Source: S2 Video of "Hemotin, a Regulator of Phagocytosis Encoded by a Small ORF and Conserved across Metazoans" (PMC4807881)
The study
The authors study hemotin (hemo), a Drosophila gene encoding an 88-amino-acid transmembrane peptide, and ask what it does in hemocytes, the fly's macrophages.

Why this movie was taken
It shows a live primary hemocyte from a hemo A4 mutant (a deletion removing hemo and a neighbouring gene, CG7691), cultured ex vivo with heat-killed E. coli particles labelled with pHrodo. S1 Video is the wild-type counterpart. Green is FYVE-GFP, driven by He-Gal4, which binds the lipid PI(3)P and marks early endosomes. pHrodo (shown red in the paper's figure) is pH-sensitive and fluoresces more strongly in acidic compartments. Grey is transmitted light, showing the cell outline. Single panel, confocal. The methods give a short Z-stack (0.5 µm steps) every 90 to 120 s for 90 min; the exact interval and time span of this 49-frame file are not stated. No clock or scale bar is visible in the frames seen.

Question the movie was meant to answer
In a hemocyte lacking hemo, how do the FYVE-GFP and pHrodo signals at bacterial particles behave over time?

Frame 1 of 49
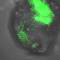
The cell is a *hemo* A4 mutant hemocyte, a fly macrophage that engulfs bacteria and digests them in phagosomes. In phagocytes generally, a newly sealed phagosome fuses with early endosomes, and the kinase Vps34 makes PI(3)P on its membrane, recruiting FYVE-domain proteins. As the phagosome matures, PI(3)P is removed or converted, proton pumps acidify the lumen, and lysosomes deliver enzymes. FYVE-GFP therefore reports the early stage, and pHrodo on the dead *E. coli* reports acidification. The experiment asks whether this handover still happens without Hemotin, although A4 also removes CG7691.

At the start, the cell already holds much FYVE-GFP, unevenly distributed. One very large, near-saturated mass runs out of the field, while a dimmer, textured patch and a smaller compact spot lie near the opposite margin. The mass probably represents crowded or enlarged PI(3)P-positive endosomes, but saturation hides individual membranes, so unbound reporter or an overlapping neighbour could contribute. pHrodo shows only faint specks, with no clear bright particle, so strongly acidified cargo is not evident in this view. Weakly acidic bacteria could be present but unseen, and one frame cannot show whether the PI(3)P is persisting or newly made.

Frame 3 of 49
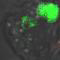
The mutant hemocyte appears to be spreading while its PI(3)P-rich compartments shift inward. Its thick, rounded edge gives way to a thinner margin reaching farther out, with scattered granules visible behind it. Hemocytes flatten this way as actin-driven lamellae adhere to the substrate, although brightness also changes after the first frame, so a focus shift may contribute.

The large FYVE-GFP mass stays near-saturated and now lies wholly in view as a compact body, which makes a dense endosome cluster or enlarged compartment more plausible but does not rule out a neighbour. The dimmer FYVE-GFP patch near the margin first thins, then FYVE-GFP appears as two patches closer to the mass. Motor-driven transport toward the cell centre could explain this, but so could new PI(3)P or a different focal plane.

pHrodo remains faint: a small speck beside the patches and a weak area near the opposite side do not establish acidification. PI(3)P clearly persists, but this interval is too short to show a maturation defect.

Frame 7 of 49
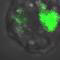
The mutant hemocyte keeps its PI(3)P pool while rearranging the compartments that carry it. The dense FYVE-GFP mass changes outline from frame to frame but stays near-saturated, with a smaller FYVE-GFP body now beside it. That suggests a mobile cluster of endosomes, although its membranes remain unresolved. The dimmer patches briefly form a loop around a darker centre, then an open arc, and finally a broken string along the nearby cell margin. An enlarged endosome passing through the focal plane could look like this, as could small endosomes regrouping. Their return outward weakens my earlier suggestion of sustained inward transport.

The cell edge is also remodelling: the thin margin has given way to a thicker, folded one, so the spreading I described was not sustained. The fold curves around a rounded area, probably an actin-driven ruffle, but no visible bacterium identifies it as a phagocytic cup.

pHrodo remains weak and intermittent, so acidification beside the persistent PI(3)P is still undemonstrated.

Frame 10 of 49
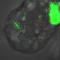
The mutant hemocyte smooths its surface while retaining PI(3)P on both sides of the cell. The fold collapses into a rounded edge almost at once, and the margin near the dimmer endosomes later indents, consistent with actin-driven ruffling and local contraction. No FYVE-GFP gathers where the fold had been. Since newly sealed phagosomes usually acquire PI(3)P within minutes, this gives no support for uptake there, although a phagosome outside the plane could be missed.

The smaller FYVE-GFP body beside the dense mass becomes a strand joined to it, then is no longer distinguishable. Fusion, tethering or movement out of focus could each explain this. The mass stays near-saturated but shifts toward the opposite side, partly leaving view. The dimmer string persists, then tightens into a short, brighter cluster, probably through endosome regrouping.

pHrodo shows only faint, transient tints and specks, including one near the mass, so sustained acidification of PI(3)P-positive cargo remains undemonstrated.

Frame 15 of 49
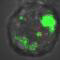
The mutant hemocyte now carries PI(3)P on more, or more visible, compartments while its dense pool draws into a compact body. Dim FYVE-GFP patches appear along the margin opposite the mass, two briefly looking like rings around darker centres. They then brighten into an arc beneath the cell edge, with a separate compact spot between arc and mass. Continued Vps34 activity or endosome clustering could produce this gain, but endosomes entering the focal plane could too. The ring-like forms suggest enlarged endosomes or phagosomes, though no bacterium is identifiable inside them.

The cell also rounds up, losing a small protrusion, probably through cortical contraction. Its outline now encloses the saturated mass, making my earlier alternative of a neighbouring cell less likely. The mass shortens and keeps a trailing lobe, consistent with a deformable cluster whose members remain unresolved.

pHrodo stays faint and diffuse, so PI(3)P persists without demonstrable acidification of cargo.

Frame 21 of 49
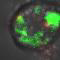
The mutant hemocyte now appears to acidify some cargo while its PI(3)P pool persists. A pHrodo-positive particle emerges beside the small FYVE-GFP spot between the arc and the dense mass, stays detectable, and ends against the mass's edge. It probably holds engulfed bacteria approaching or docking with PI(3)P-rich endosomes, but fusion is unresolved. A second pHrodo signal then overlaps FYVE-GFP at the far end of the arc.

Early phagosomes elsewhere can be mildly acidic while carrying PI(3)P, so this overlap could be a normal intermediate, a delayed handover, or separate vesicles stacked in depth; coarse colour resolution also limits the match. Still, pHrodo is no longer merely flickering, so loss of *hemo* and CG7691 does not seem to block all acidification.

The FYVE-GFP arc brightens and extends along the margin, making a passing focal effect less likely as its sole cause. Outside the cell, a granular, weakly pHrodo-positive patch nears the edge, possibly clumped bacteria, with no engulfment visible.

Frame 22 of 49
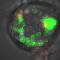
The mutant hemocyte brings its acidified cargo into closer register with the dense PI(3)P pool. The pHrodo particle that touched the mass's edge now partly overlaps it, with a weaker pHrodo tail outside. A phagosome docking or fusing with PI(3)P-rich endosomes would look like this. So would a phagosome keeping PI(3)P while acidifying, or one sliding above or below the mass, and one frame cannot separate these.

At the far end of the arc the relation loosens: pHrodo now lies mostly beyond the FYVE-GFP, with overlap only at their junction. The earlier overlap there may therefore have been neighbouring vesicles rather than one compartment carrying both signals.

The arc now forms a more continuous chain beneath the margin, including rounded units that resemble clustered or enlarged endosomes, while the mass becomes more compact but stays near-saturated. PI(3)P thus persists alongside acidification. The weakly pHrodo-positive material outside remains against the cell, with no visible engulfment.

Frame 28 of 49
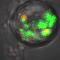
The mutant hemocyte appears to strip most PI(3)P from one acidified body and then begin restoring it. At the arc's far end, FYVE-GFP on the pHrodo-positive body falls to roughly a fifth by the middle of this interval, then climbs back to its earlier level while pHrodo stays strong. Phagosomal PI(3)P comes in two waves in *C. elegans* (PMC3260314), so a second wave is possible. A vesicle sliding past, or a change of focal depth, could look similar.

The other pHrodo particle slides off the dense FYVE-GFP mass, sits across a clear gap with a faint FYVE-GFP signal still on it, then returns and ends overlapping a smaller FYVE-GFP lobe. The overlap I noted earlier was therefore not stable fusion; reversible docking or passage above or below the mass fits better.

The arc condenses into thicker clumps, one joining the mass in a band before the whole breaks into several bodies. This supports a deformable cluster of endosomes over a single giant vesicle. The weakly pHrodo-positive clump outside moves from beneath the mass to beneath the arc, so the cell has probably slid or rolled past it, which may carry some organelles along. No engulfment is visible.

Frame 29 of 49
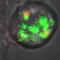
The mutant hemocyte redistributes its PI(3)P-rich endosomes toward the cell interior without clearing PI(3)P from the neighbourhood of acidified cargo. The FYVE-GFP body nearest the margin moves inward and stretches into a band reaching the lobe that carries the pHrodo particle, leaving a dimmer patch at the edge, while the middle body shifts toward the arc. Such a coordinated one-frame shift probably combines motor-driven movement with cell or focal drift.

The pHrodo particle now sits where band and lobe meet, with weaker, narrower overlap. Its contact with PI(3)P compartments thus outlasts one frame, favouring continued docking over a passing touch, but fusion remains unproven. At the arc's other end, pHrodo and FYVE-GFP move together as abutting signals, consistent with tethered vesicles or one phagosome with uneven PI(3)P; coarse colour resolution cannot separate these.

Outside, the weakly pHrodo-positive material lies more broadly along the cell, still without visible engulfment.

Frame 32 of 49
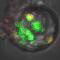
The mutant hemocyte now appears to add PI(3)P to a compartment that is already acidic. At the arc's far end, FYVE-GFP and pHrodo go from abutting to overlapping across most of one rounded body, with FYVE-GFP nearly doubling there over three frames while pHrodo stays level. The body sits apart from other FYVE-GFP compartments, with almost none around it, so spillover from neighbours is unlikely. That favours an acidified phagosome regaining PI(3)P, by local synthesis or fusion with an early endosome, although an endosome stacked above or below it remains possible.

The other pHrodo particle parts from the dense pool: its FYVE-GFP lobe fades, the adjoining band rounds up and moves inward, and the particle stays near the margin. Its contact was therefore not lasting docking, as I had favoured. It keeps about a third of the FYVE-GFP it showed beside the lobe, now with almost none around it, so its PI(3)P is reduced, not lost.

The middle FYVE-GFP body joins the arc's cluster, leaving two main groups, probably through endosome clustering. Outside, the cell edge bulges toward a more compact, weakly pHrodo-positive clump, perhaps early contact with bacteria, but no closed cup is visible.

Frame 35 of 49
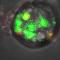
The mutant hemocyte builds up PI(3)P on an acidified compartment. The double-positive body at the arc's far end gains FYVE-GFP by about two fifths while its pHrodo stays level, and it shifts toward the cell edge. This durable match strengthens the case for one phagosome regaining PI(3)P, although a stack of vesicles remains possible. The particle near the opposite margin keeps its pHrodo with only a weak, variable FYVE-GFP contribution, so acidified cargo within this one cell differs in its PI(3)P.

FYVE-GFP compartments also spread from about a quarter to a third of the cell's outline, though the cell is no longer shrinking. More PI(3)P or more reporter could produce this gain, as could endosomes entering the focal plane. The arc's cluster separates into a strip under the margin and two adjoining inner bodies, while the other dense group moves away, probably by untethering and transport.

The bulge toward the outside clump smooths into a rounded edge, without a visible cup. Weak pHrodo lies just inside that edge, against the FYVE-GFP strip; it could be newly internalized bacteria, but entry was not seen.

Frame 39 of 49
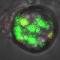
The mutant hemocyte holds PI(3)P on its acidified compartment while its wider PI(3)P-positive pool remains enlarged. The double-positive body stays rounded and keeps FYVE-GFP at a steady, high level beside pHrodo that dims slightly, moving largely with the cell. FYVE-GFP fills in beside it toward the margin, briefly forms a continuous region with it, then dims, leaving the body distinct. That looks more like transient contact with endosomes than lasting fusion. The body's persistence also makes a chance stack of separate vesicles less likely, though depth is still unresolved.

Elsewhere FYVE-GFP compartments gain a little more area, mostly early in this interval, without the cell shrinking. A small FYVE-GFP spot appears beside one inner body and ends up adjoining it, probably tethered. The two inner bodies separate, one staying linked to the marginal strip by smaller patches. PI(3)P is therefore not clearing, although focus could contribute to the gain.

The particle near the opposite margin keeps its pHrodo, and its FYVE-GFP contribution only fluctuates. Weak pHrodo persists at the end of the strip, while the outside clump shows no visible engulfment.

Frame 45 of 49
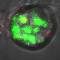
The mutant hemocyte now shows two different outcomes for its acidified cargo. The rounded double-positive body keeps strong FYVE-GFP and pHrodo throughout, so PI(3)P persists on or tightly against an acidified compartment. At the end, its pHrodo lies toward the cell interior and FYVE-GFP extends toward the margin, perhaps because an endosome is touching it again. The particle near the opposite margin instead loses its FYVE-GFP contribution within about three frames, while most of its pHrodo remains, and then its pHrodo falls to roughly half. That order fits PI(3)P removal from one phagosome. Bleaching alone is unlikely, because the durable body's pHrodo hardly dims over the same frames, but movement out of focus could contribute, and lower pHrodo need not mean reduced acidity.

The small FYVE-GFP spot separates from the inner body it adjoined, so that contact was temporary. The lower inner body lengthens and joins the marginal strip, probably by endosome clustering, and FYVE-GFP compartments still widen slightly, so the overall pool is not clearing. Weak pHrodo at the strip's end fades, weakening my suggestion of newly internalized bacteria there.

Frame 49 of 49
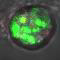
The mutant hemocyte ends the movie with PI(3)P still abundant and still closely matched to its most durable acidified cargo. The rounded double-positive body keeps FYVE-GFP and pHrodo together throughout, and it stays distinct as the FYVE-GFP beside it varies. Its own PI(3)P therefore probably does not depend on that neighbouring contact, although depth remains unresolved. Weak pHrodo persists near the opposite margin with no detectable FYVE-GFP, so one acidified particle has probably shed PI(3)P while another retains it. The small FYVE-GFP spot elongates toward the inner body, probably through tethering, and the other groups mainly reshape.

The wild-type movie shows what is unusual. There, two trackable particles acquire pHrodo with FYVE-GFP, then lose most FYVE-GFP after six or seven frames while pHrodo stays strong, whereas other particles lie in FYVE-GFP-rich regions to the end. The wild-type endosomal pool does not clear either, so the durable body is the more telling difference. Excess synthesis by PI3-kinases or slow removal by myotubularin phosphatases could cause it; loss of the worm phosphatase MTM-1 prolongs phagosomal PI(3)P (PMC3260314). PIKfyve is less certain, since its loss did not prolong PI(3)P on *Dictyostelium* phagosomes (PMC6382210). Assigning the effect to *hemo* still requires excluding CG7691.

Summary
A macrophage marks young phagosomes with PI(3)P, reported here by FYVE-GFP, then normally removes or converts that lipid as the lumen acidifies, which brightens pHrodo. This mutant hemocyte starts with a near-saturated FYVE-GFP mass, dimmer patches and little pHrodo (frames 1–10). From frame 15, FYVE-GFP builds up along the opposite margin, and by frame 21 acidified cargo is detectable. One pHrodo particle repeatedly meets and leaves PI(3)P-rich bodies (frames 19–32), while the mass breaks up and regroups, as a cluster of endosomes would. A second body overlaps FYVE-GFP at frames 20–23, has little by frames 24–26, then regains it to a higher level by about frame 35 and keeps it to frame 49. Meanwhile FYVE-GFP compartments spread from about a quarter of the cell outline (frames 32–34) to nearly half (frame 49). No engulfment was seen, so the age of either phagosome is unknown. If each frame is one stack taken every 90–120 s, the movie spans roughly 72–96 min and the lasting overlap (frames 30–49) about 28–38 min.

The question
Partly. Without *hemo*, pHrodo still appears, so acidification is not completely blocked, but PI(3)P does not stay off acidified cargo: one body regains FYVE-GFP and holds both signals for about 20 frames. In the wild-type movie (S1), two trackable particles lose most FYVE-GFP after six or seven frames of overlap while pHrodo stays strong, and one stays low for over 20 frames. Other wild-type particles remain in FYVE-GFP-rich regions, so the contrast is not absolute. The wider FYVE-GFP pool does not clear in wild type either, so its persistence alone is not a mutant effect. Nor is persistence uniform in the mutant: its other particle loses FYVE-GFP by frame 42 while weak pHrodo remains. Overlap could still reflect vesicles stacked in depth, frame intervals may differ between the files, and saturation and coarse resolution limit measurement. These are single cells, and A4 also removes CG7691, so more cells and rescue with *hemo* alone are needed.

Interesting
1. One acidified body appears to lose PI(3)P and then regain it, ending higher than before (frames 20–35). *C. elegans* phagosomes show two PI(3)P waves, the second weaker (PMC3260314); a strong second wave would fit excess PI3-kinase activity or weak phosphatase activity. Confidence is moderate, because an endosome settling against the body looks similar. Fast 3D imaging with Rab5 and Rab7 reporters, with Vps34 or class II PI3-kinase knocked down, would test it.

2. Two acidified particles in one cell differ in PI(3)P (frames 32–49). Each phagosome may control its PI(3)P locally, or the two may differ in age. The difference is fairly certain, its cause is not. Synchronized uptake with tracking of each phagosome would separate these.

3. A pHrodo particle meets, leaves and again meets PI(3)P-rich bodies (frames 19–32). This may be reversible tethering, with fusion failing or transient. Confidence is low to moderate, because passage in depth looks similar and the cell may itself have rolled past the outside clump then. Loading endosomes with a fluid tracer and watching for its transfer would test fusion.

4. The FYVE-GFP area nearly doubles after the cell has finished rounding up (frames 32–49). Crowding by rounding therefore cannot explain it all. PI(3)P may accumulate, reporter may increase, or endosomes may settle into the imaged plane. The visible gain is fairly certain, net synthesis is not. Unsaturated whole-cell 3D measurement would decide; mutant cells without bacteria would show whether cargo is needed.

